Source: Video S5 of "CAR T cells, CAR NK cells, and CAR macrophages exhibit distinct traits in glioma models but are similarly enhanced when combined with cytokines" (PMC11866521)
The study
The authors compare mouse and human T cells, natural killer (NK) cells and macrophages carrying the same NKG2D chimeric antigen receptor (CAR), delivered by mRNA electroporation, against glioblastoma models in culture and in mice.

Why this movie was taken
It is the mock (no CAR) condition for NK cells in a live co-culture assay; companion movies show NK cells with the full CAR, NK cells with a CAR lacking its CD3ζ signalling domain, and tumour cells alone. Mouse GL-261 glioma cells expressing tdTomato (red) were seeded first, 10,000 per well of a 96-well plate; primary mouse NK cells, expanded from spleen with IL-15 and electroporated with ZsGreen mRNA (green), were then added at 2 NK cells per tumour cell. Single panel, red and green merged, with black side bars. MuviCyte fluorescence microscope, one picture every 10 min; the printed clock runs from 00:20 h to 34:20 h. Scale bar 100 µm.

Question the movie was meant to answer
What happens over time to the glioma cells, and to the area they cover, when cultured with NK cells that carry no CAR?

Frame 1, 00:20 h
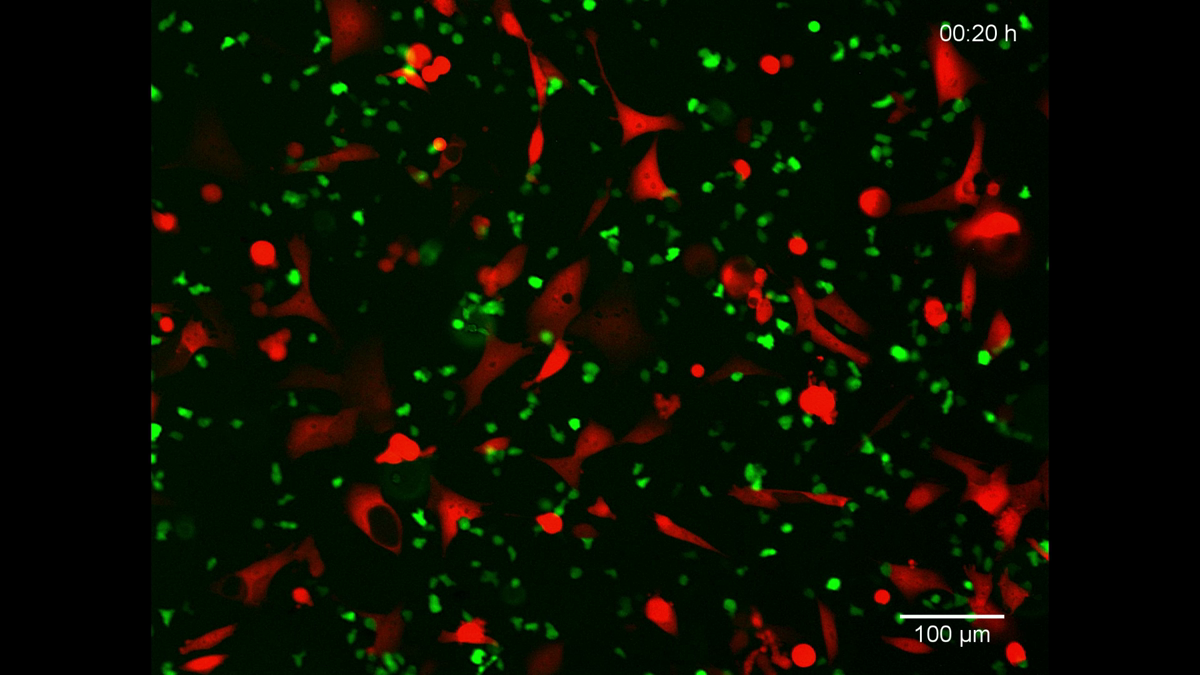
This co-culture sets adherent mouse glioma cells, GL-261 marked by tdTomato, against smaller primary NK cells carrying ZsGreen made from electroporated mRNA. From other work, NK cells crawl over potential targets and weigh activating signals, such as native NKG2D binding stress ligands, against inhibitory signals from MHC class I. When activation wins, they release perforin and granzymes at the contact. IL-15-expanded NK cells are already primed, so without a CAR this well tests whether their native killing can hold back a tumour population that would otherwise divide and spread. The area covered by tdTomato will be the readout, although it reflects spreading as well as cell number.

At present the glioma layer is sparse. Many cells are attached as spindles or polygons with thin processes, leaving open substrate to grow into. Others are round, which could mean mitosis, incomplete attachment or death, and one bright cell with a ragged, blebbed outline is probably dying. This early, such damage may come from plating and cannot be pinned on NK cells. The NK cells are dispersed, singly or in small clumps; many have irregular, elongated shapes that suggest motility, and some touch glioma cells. A single frame cannot show whether those contacts are productive.

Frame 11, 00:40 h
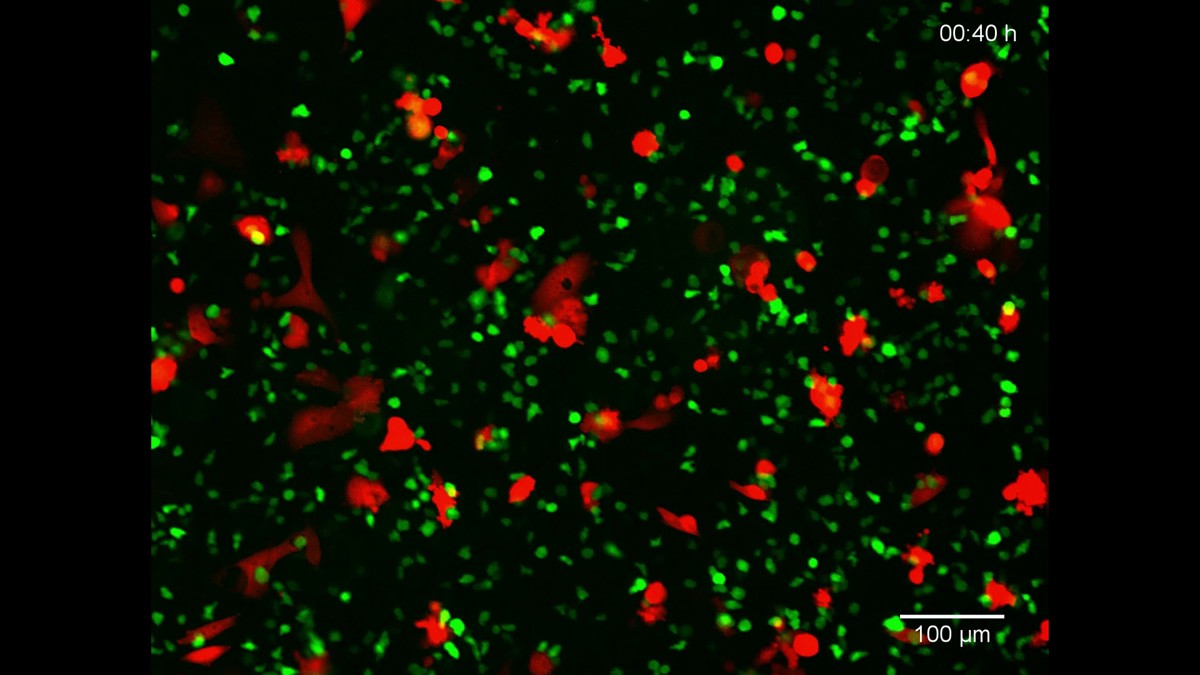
The glioma cells are collapsing one after another, fast enough to suggest that NK cells are already killing them without a CAR. Within 20 minutes, many spread spindles and polygons have retracted into compact, bright, blebbed bodies. In a branched group near one edge, the cell body was blebbing at 00:30 h while a process was still extended, and by 00:40 h it had contracted into a lobed mass. Such ragged blebbing, in so many cells, argues against mitotic rounding and fits caspase-driven actomyosin contraction as adhesions fail; in apoptotic fibroblasts, forceful contraction and blebbing need caspase cleavage of ROCK1 (PMC8087448). Granzymes or death-receptor ligands from NK cells could start it. Most collapsed cells stay bright, so they have probably not yet lysed, and thickening may raise their tdTomato signal.

ZsGreen NK cells are now denser among the targets, too soon for division, so they probably settled or crawled into the focal plane; several touch or overlap collapsing cells. In the companion tumour-alone well the glioma cells stay spread over the same 20 minutes, so light or assay stress is an unlikely cause, and the presence of NK cells is the likelier one.

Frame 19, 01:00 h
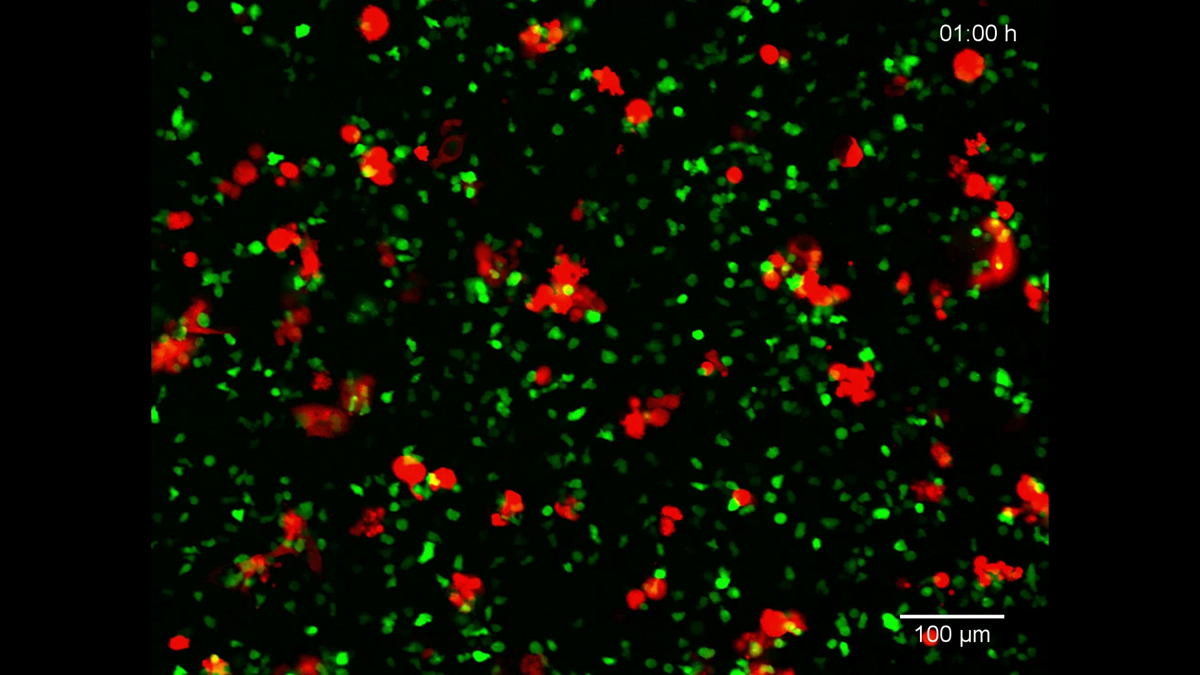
The killing-like collapse has now reached most of the glioma cells that were still spread, and these later cases link it more closely to NK contact. Near the centre, a flat cell with a visible nucleus had shrunk and brightened with an NK cell on it by 00:50 h, and is a lobed mass by 01:00 h. The branched and forked cells near one side have also pulled in their processes, the forked one with NK cells along it. Staggered collapse of attached cells fits separate lytic hits, probably granzyme-driven, better than one plating shock, though overlap does not prove a synapse.

Dying bodies are also losing anchorage: one lobed body appears to shift into a neighbouring group, where NK cells gather. tdTomato coverage is therefore falling mainly by contraction, since most bodies remain bright. A few dim, hollow cells may be leaking or ballooning, an early sign of lysis. The smooth spheres could still be viable or mitotic; no division is evident.

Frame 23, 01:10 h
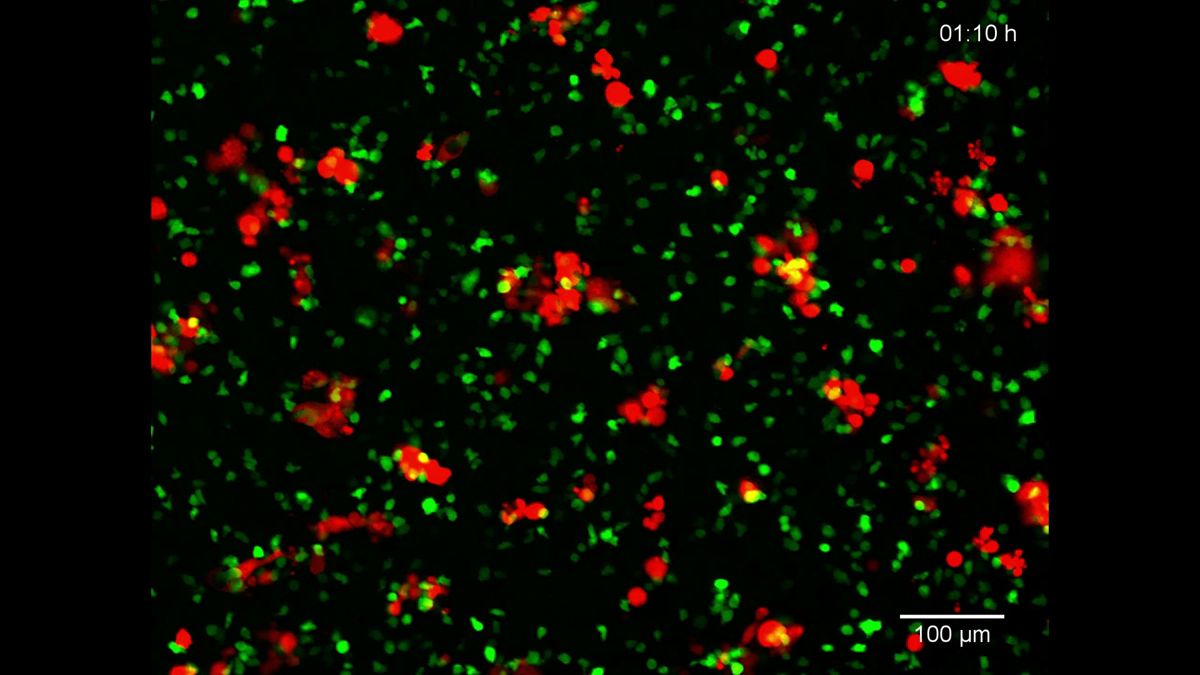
The killing-like collapse is now taking the last spread glioma cells and some of the round ones. The broad flat cell beside an NK-covered neighbour has lost its angular edge and sprouted lobes as the two draw together, with NK cells along their margins. At the left edge, a cell has lost its long pointed process and become a lobed mass under NK cells. A large smooth sphere near the upper right has turned irregular and lobed rather than splitting into two daughters, which weakens the mitotic reading for that cell.

Other bodies look like clusters of small beads, fitting late apoptosis, in which caspase-driven contractility breaks a cell into membrane-bound fragments. Many have shifted and clumped, probably because failed adhesions leave them loose to be pushed by NK cells or carried by fluid. Most keep bright tdTomato, so widespread membrane rupture has probably not begun. The hollow, dim cell near the top persists but is narrower, which favours shrinkage over ballooning.

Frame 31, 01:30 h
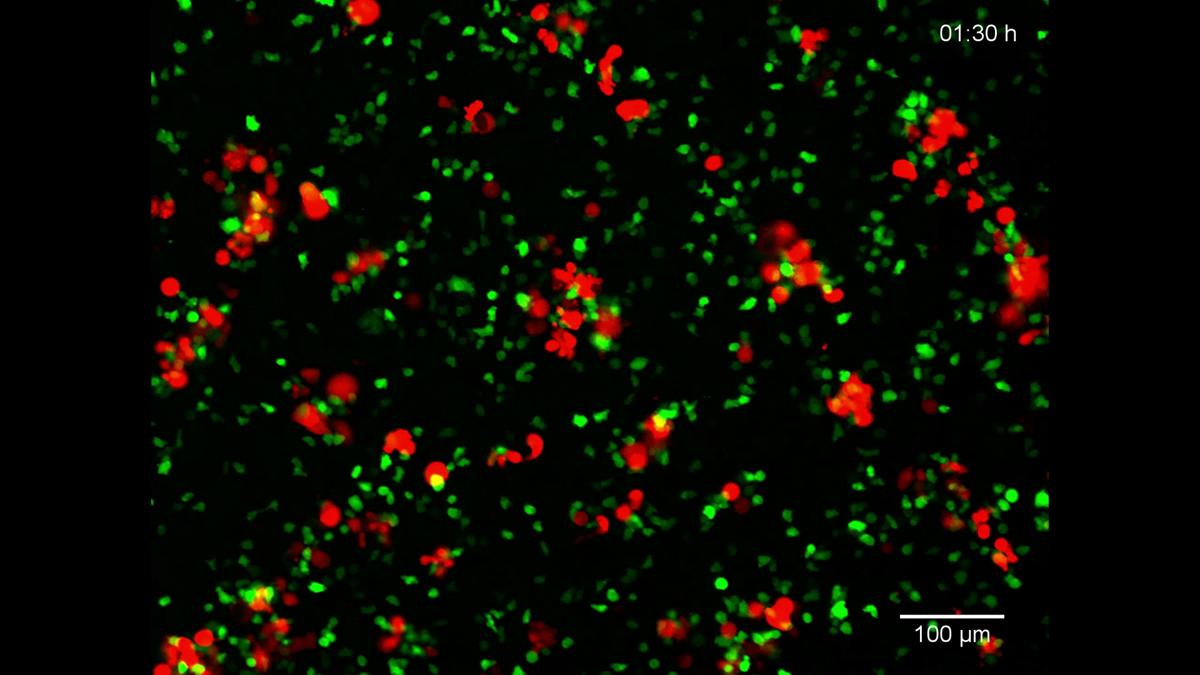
The last elongated glioma cells have lost their hold and rounded up, so almost none remain spread. The two long cells at lower left have become separate rounded and lobed bodies, and the flat group above them has turned into smooth spheres, one quite large. Reduced adhesion with strong cortical contraction would explain this, while swelling could mark the start of secondary necrosis.

NK cells hold some targets persistently: a round body that separated from its lobed partner keeps an NK cell at its lower edge for at least 10 minutes, although ZsGreen overlap cannot show that granules were released.

Near the top, lobed and spherical bodies have become smooth and elongated, so some glioma cells may still be contractile and alive, and for those the blebbing and detachment could still be reversible. Most bodies keep bright tdTomato, with a few dim spheres that are either leaking or out of focus. Respreading would show survival; lasting tdTomato loss would favour lysis.

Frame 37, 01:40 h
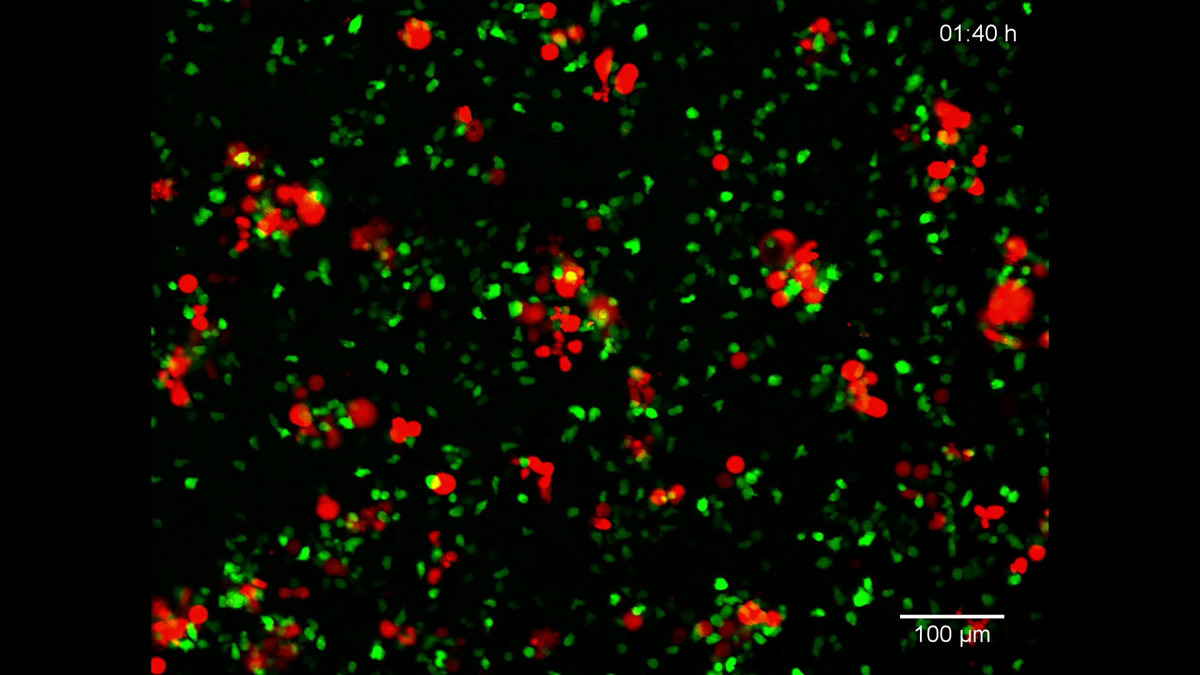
Some glioma bodies are now breaking apart and losing tdTomato, which strengthens the case for death over reversible blebbing, though only locally. Below the central cluster, two bright bodies with NK cells against them have given way to two smaller, dimmer groups of beads, still bearing NK cells. Caspase-driven fragmentation with early membrane leakage would explain this, but rolling or lifting out of focus could also dim them. In the central cluster, a petal-like body has resolved into separate small spheres, consistent with blebs pinching off as apoptotic bodies.

Other glioma cells keep an active cortex: a smooth elongated body near the top has become a teardrop with a beaded tail, and a curved one has straightened. Neither has clearly respread, so survival remains unproven. Most bodies stay bright, so wholesale lysis has not occurred. Detached bodies continue to clump, one joining the upper-left cluster, so falling coverage partly reflects lost adhesion and aggregation.

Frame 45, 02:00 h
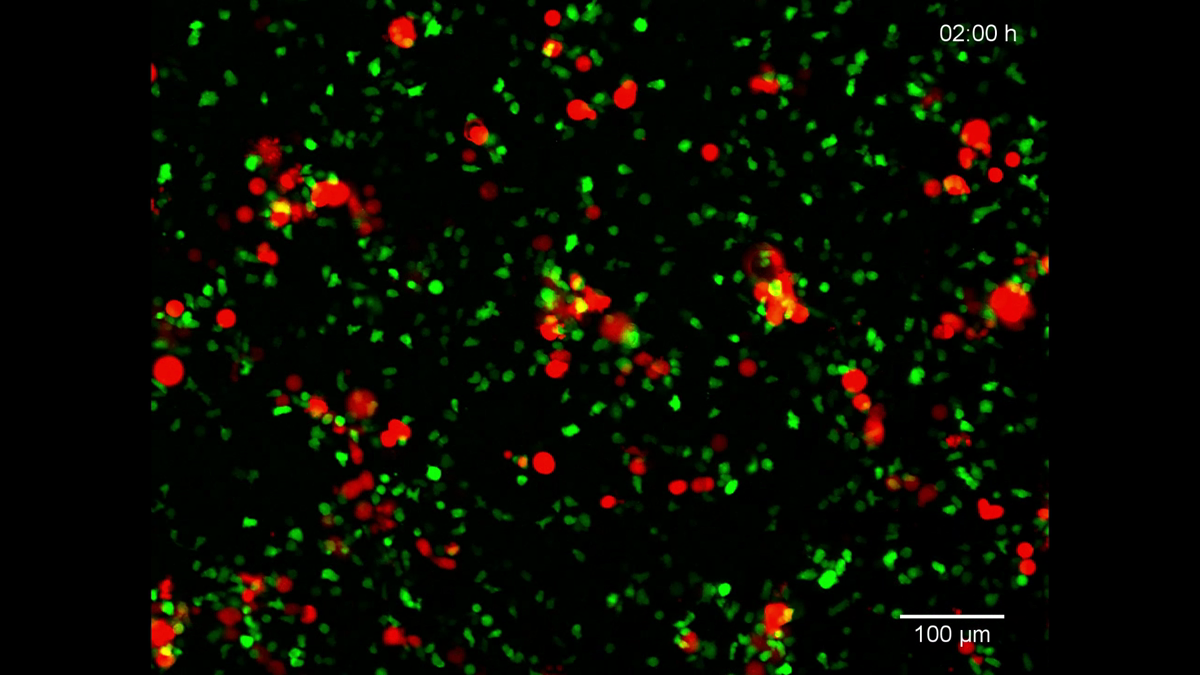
The glioma cells remain detached and non-adherent, but several are now changing from blebbed masses into smooth spheres. The bent body below the central cluster shortens, then becomes a single bright sphere with small beads beside it. The teardrop near the top has drawn in most of its tail, and the lobed cell at upper right has rounded. Blebs retracting into a surviving cell would produce this, but so would an apoptotic cell whose contractions stop and whose cortex relaxes as it swells. Bright tdTomato shows that most membranes still hold protein, while the absence of respreading leaves recovery unproven.

The bead groups below the central cluster have brightened again, so the 01:40 h dimming there was probably partly focus and is weak evidence for leakage.

NK cells now overlap the central cluster and the one around the large hollow cell more heavily. This could reflect crawling onto targets or loose bodies being gathered together; the hollow cell's persistent dim interior may be a vacuole or blister.

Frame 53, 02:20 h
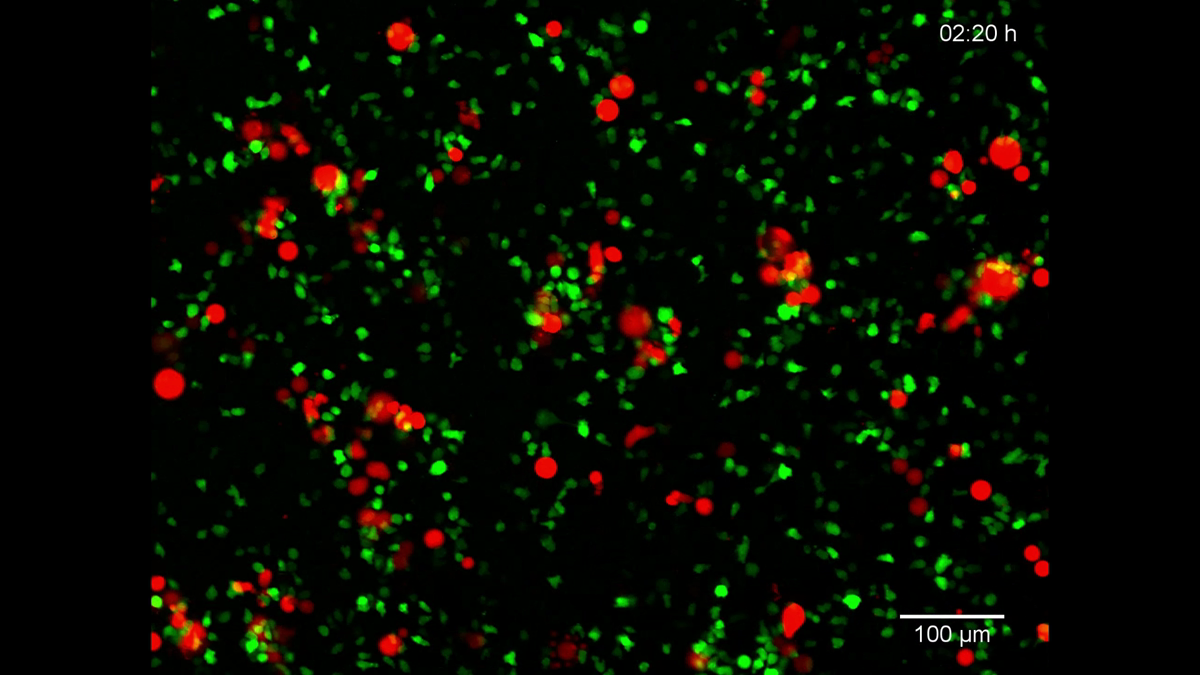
Glioma cells continue to round up without reattaching, and a few now disappear altogether. The heart-shaped cell toward the lower right has merged its two lobes into one smooth sphere by 02:20 h, and the two lobed cells near the top are spheres by 02:10 h. Bleb retraction or loss of cortical tension in dying cells could explain this, but no cell has respread, so recovery gains no support.

In the chain of three bodies at mid-right, the large sphere and its blurred partner vanish between 02:10 and 02:20 h, leaving one small body beside NK cells. Abrupt lysis would release soluble tdTomato that fast, but loose cells could also have drifted away.

NK cells increasingly cap the largest body near the right edge, whose outline turns ragged, consistent with attack though not proof of it. The central cluster, meanwhile, splits into an NK-rich remnant and separate glioma bodies, so the aggregation noted earlier is partly reversible.

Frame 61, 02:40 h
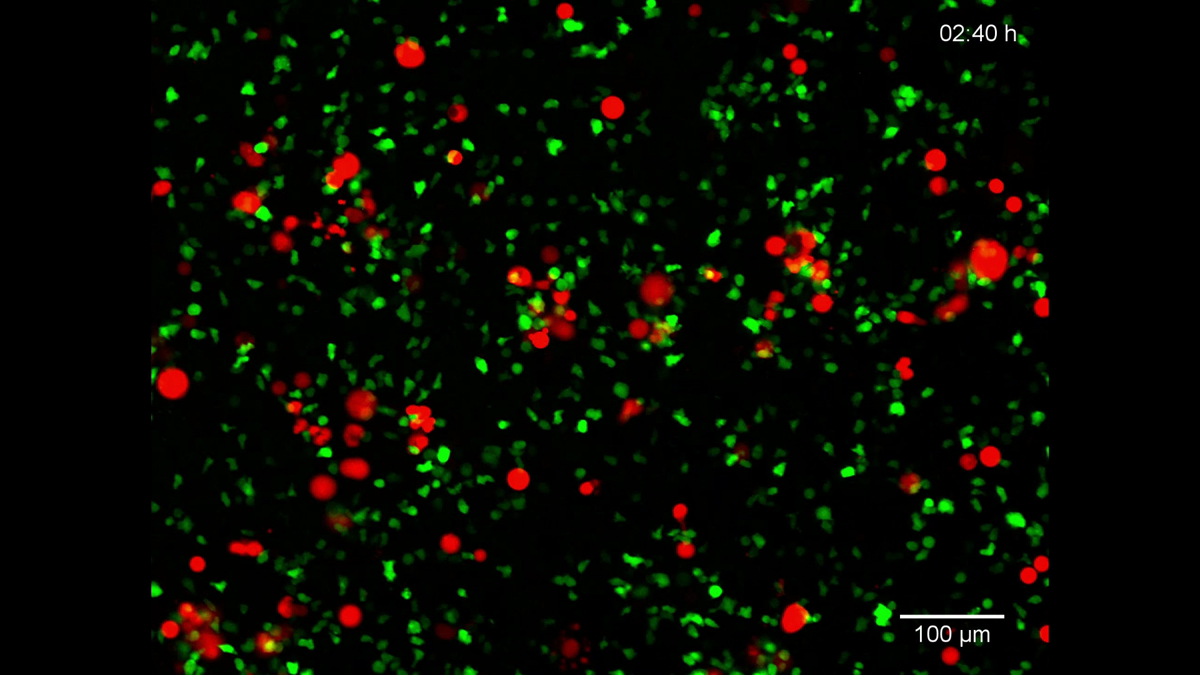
The glioma population is still being lost, but with no clear link to NK contact. A large, bright sphere at upper right, not visibly capped by NK cells, is intact at 02:30 h and gone by 02:40 h, and one of two spheres near the top vanishes over the same step. Swelling followed by membrane rupture would release tdTomato this quickly, but no ghost remains and unattached cells can drift off, so these losses are not proof of lysis.

The largest body near the right edge goes the other way: its ragged outline becomes a smooth sphere as most NK cells leave its surface. The earlier reading of attack there is therefore weakened; the raggedness was probably partly overlapping cells.

Elsewhere death looks more likely: at upper left, a beaded strand breaks into small, bright fragments, fitting late apoptosis. Other cells keep a contractile cortex: a lobed body beside the hollow cell's cluster becomes a rod and then grows a tapered tail. None has respread.

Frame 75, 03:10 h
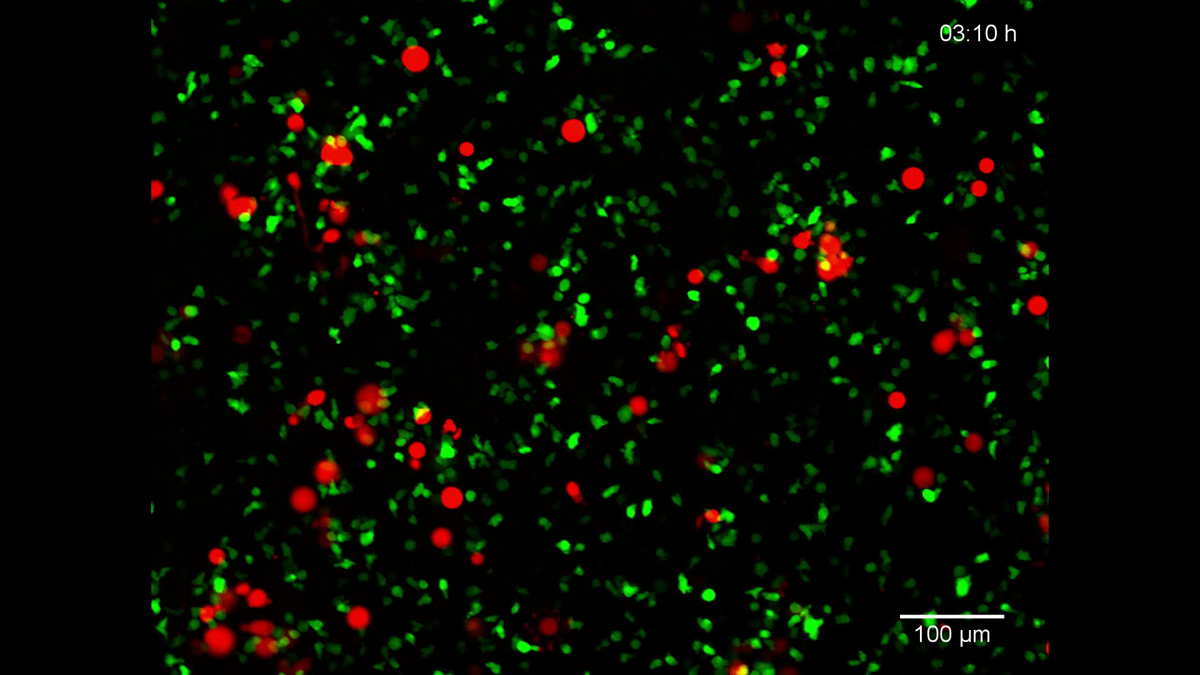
Large, rounded glioma cells are now lysing, and one gives the clearest evidence so far. The biggest body near the right edge is bright at 02:50 h, a uniformly dim, still-wide sphere at 03:00 h and almost gone by 03:10 h, while its neighbours stay bright. Membrane failure that lets tdTomato leak out fits this best, although a loose cell leaving focus could look similar. Large spheres at the left edge, beside the central cluster and near the bottom are also lost, without a visible ghost. None of this links rupture to NK contact: few NK cells touch the right-hand body as it fades, so delayed secondary necrosis is plausible.

At upper left, the small fragments are succeeded by long beaded strands, then one thin tail with a bright head. The earlier note was therefore too firm in calling this late apoptotic breakup: stretched processes could be apoptotic protrusions, tethers between moving cells or a living cell's extension. No broad respreading is visible.

